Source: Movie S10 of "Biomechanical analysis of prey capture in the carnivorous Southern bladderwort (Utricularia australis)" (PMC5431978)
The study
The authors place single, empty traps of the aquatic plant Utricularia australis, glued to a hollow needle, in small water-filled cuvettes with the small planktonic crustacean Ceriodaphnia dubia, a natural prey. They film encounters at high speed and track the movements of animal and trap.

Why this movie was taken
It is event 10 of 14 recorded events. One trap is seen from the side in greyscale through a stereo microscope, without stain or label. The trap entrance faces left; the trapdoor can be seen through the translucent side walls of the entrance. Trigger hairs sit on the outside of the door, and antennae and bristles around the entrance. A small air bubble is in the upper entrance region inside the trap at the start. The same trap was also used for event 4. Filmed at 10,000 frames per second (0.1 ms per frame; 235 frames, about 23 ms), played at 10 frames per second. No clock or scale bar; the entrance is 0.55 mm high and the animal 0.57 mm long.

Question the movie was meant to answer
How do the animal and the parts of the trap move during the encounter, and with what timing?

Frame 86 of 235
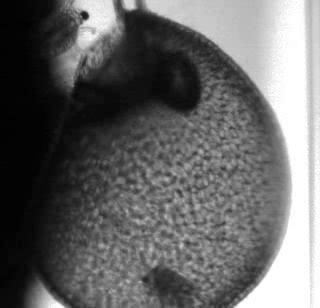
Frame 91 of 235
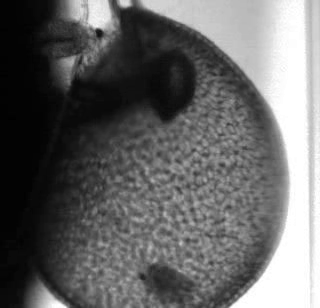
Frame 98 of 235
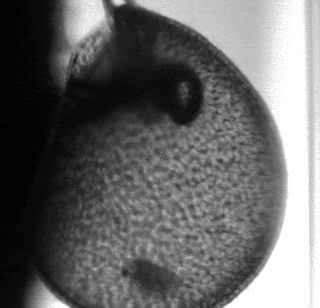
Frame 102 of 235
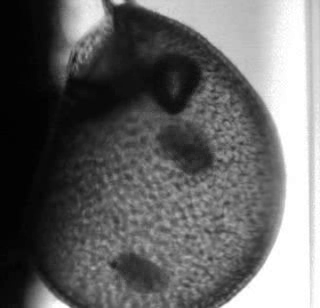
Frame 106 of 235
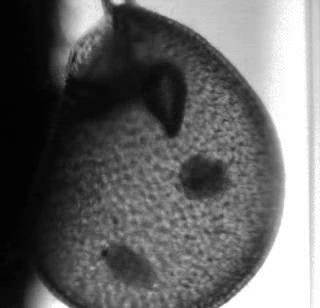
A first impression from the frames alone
Side-wall mosaic loses its sharp pattern at firing and settles into a lastingly different one, a possible read-out of wall recoil toward the viewer. Seen: the mid-wall cell pattern is stable to about frame 81, softens and shifts in frames 86-101, then settles as a different texture, with clear honeycomb cells nearer the back wall. It does not return to its frame 1 look, even near frame 182 when the entrance is back at its starting place. The back profile also stays slightly inside its original line. Known: a fired bladder's side walls spring outward. Inference: the lasting change in focus and overlap of near and far walls records out-of-plane recoil, which the notes treated as unmeasurable here. It could time the wall separately from whole-trap rocking.

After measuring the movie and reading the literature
Bladderwort wall cells clock the trap's spring-back
When one filmed bladderwort trap fired, the cells seen through its side wall took on a new pattern, mostly within about two thousandths of a second, and kept it while the whole trap swung back and forth, so the pattern can time the wall's change of shape separately from the swing.

A set bladderwort trap is a spring: pumping has drawn its side walls inward. When the door opens they spring back and water rushes in. From the side this motion lies along the line of sight, and the source paper measured the door, the prey and the swing of the trap, but not the wall.

What cannot be tested comes first: without a depth calibration or second view, these movies cannot show that the wall moved toward the viewer, and my attempt to separate near and far walls failed. "Partly supported" reflects that.

The first reader's observation is real. In Movie S10 the cell pattern is unchanged (correlation 0.99) through frame 83; in 58 front and middle patches it drops to 0.50 by frames 99-100 and does not recover; chance is 0.25. Later frames match each other at 0.95-0.99, and at 0.91 with the trap turned by 3.3 degrees. The change therefore does not reverse with the in-plane swing, as the reader's refutation test demanded. Blur does not reproduce it, and strain does not jump at later key frames. A lasting tilt out of the plane remains possible.

Near the back margin, cells shorten horizontally by about 4.7% and hardly vertically. Shortening begins at frame 83 and is 84-87% complete at frame 103, about 2 ms later, then drifts slightly while the trap swings through 5 degrees. This is one firing. A wall made steeper as the side bulges would do this, but that is inference.

The other movies support the change more than the number. All 4 of 4 lose the set pattern and reach a new one above chance, yet gradually, with dips in S4. Shortening appeared in 1 of 4, S14, and partly drifted back; S8 gave the opposite sign on few patches, S7 was unstable and S4 lost tracking.

Lasting outward relaxation is known: the review PMC4717191 pictures the wider fired trap in this species, and PMC3103537 followed width over many firings. What may be new is only the frame-by-frame timing from wall cells; Vincent's fast-imaging paper was not available to me.

One detail merits a test. On 48 fixed patches, shortening slows in frames 91-96, with the animal across the doorway, and speeds up more than threefold as it passes. The prey may briefly throttle the recoil. Against this, errors are about 0.003, a key frame falls at 97, the published prey speed keeps rising, and it is one event. Uncompressed originals would settle it.

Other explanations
(1) Whole-trap rocking or tilt: against, post-firing frames at -3.3 to +0.6 degrees from frame 201 match one another at 0.91-0.99 and strain does not follow the swing. For: a single lasting out-of-plane tilt is not excluded by one camera and would also foreshorten cells along one axis. As main cause 0.10. (2) Defocus alone: against, the blur test fails and the back regains sharpness; for, mid-wall sharpness stays below its start. As sole cause 0.02; as a contributor likely. (3) Video compression: key frames every 12 frames. Against, strain steps at 11 later key frames (-0.0019 to +0.0010) are within or near the 0.0015 s.d. of all steps, and the change lasts. As cause 0.01; extra blur in frames 86-120 possible. (4) Prey, bubble or flow shadow: clear patches change too; 0.02.

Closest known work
Nearest: PMC4717191 (opened, keyword passages), a review picturing U. australis with trap diameter between the lateral walls larger after firing, and larger again after piercing. Same: lasting outward wall relaxation. Differs: end-on diameter, no per-frame cell tracking in the passages read. PMC3103537 (opened, keyword passages): width of U. inflata and U. australis traps seen from above over spontaneous firings. Same: width as trap state. Differs: spontaneous firings; cell pattern not used. PMC5608911 (opened, keyword passages): wall relaxation stated, fluid speeds compared. PMC5431978: source. Vincent and colleagues' fast-imaging paper (the source's ref. 7) was not found in my 6 searches and not read; it may time wall or volume recovery. Left as new, at most: per-frame timing of the wall change from cells in a side view, in 1 movie.

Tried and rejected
Two-layer test for near and far walls: no consistent second correlation peak; peaks about 10 px away may be cell spacing. Mid-wall affine strain: 8-15 points, sign changes between frames. Strain in S4, S7, S8: few inliers or unstable, S8 of opposite sign. Dorsal-corner matcher hit its search limit at frame 89 and 99; ignored. "Recoil stalls" reduced to "slows" after the fixed-patch refit. "Stable second pattern in S4 and S7" reduced to "gradually settling".

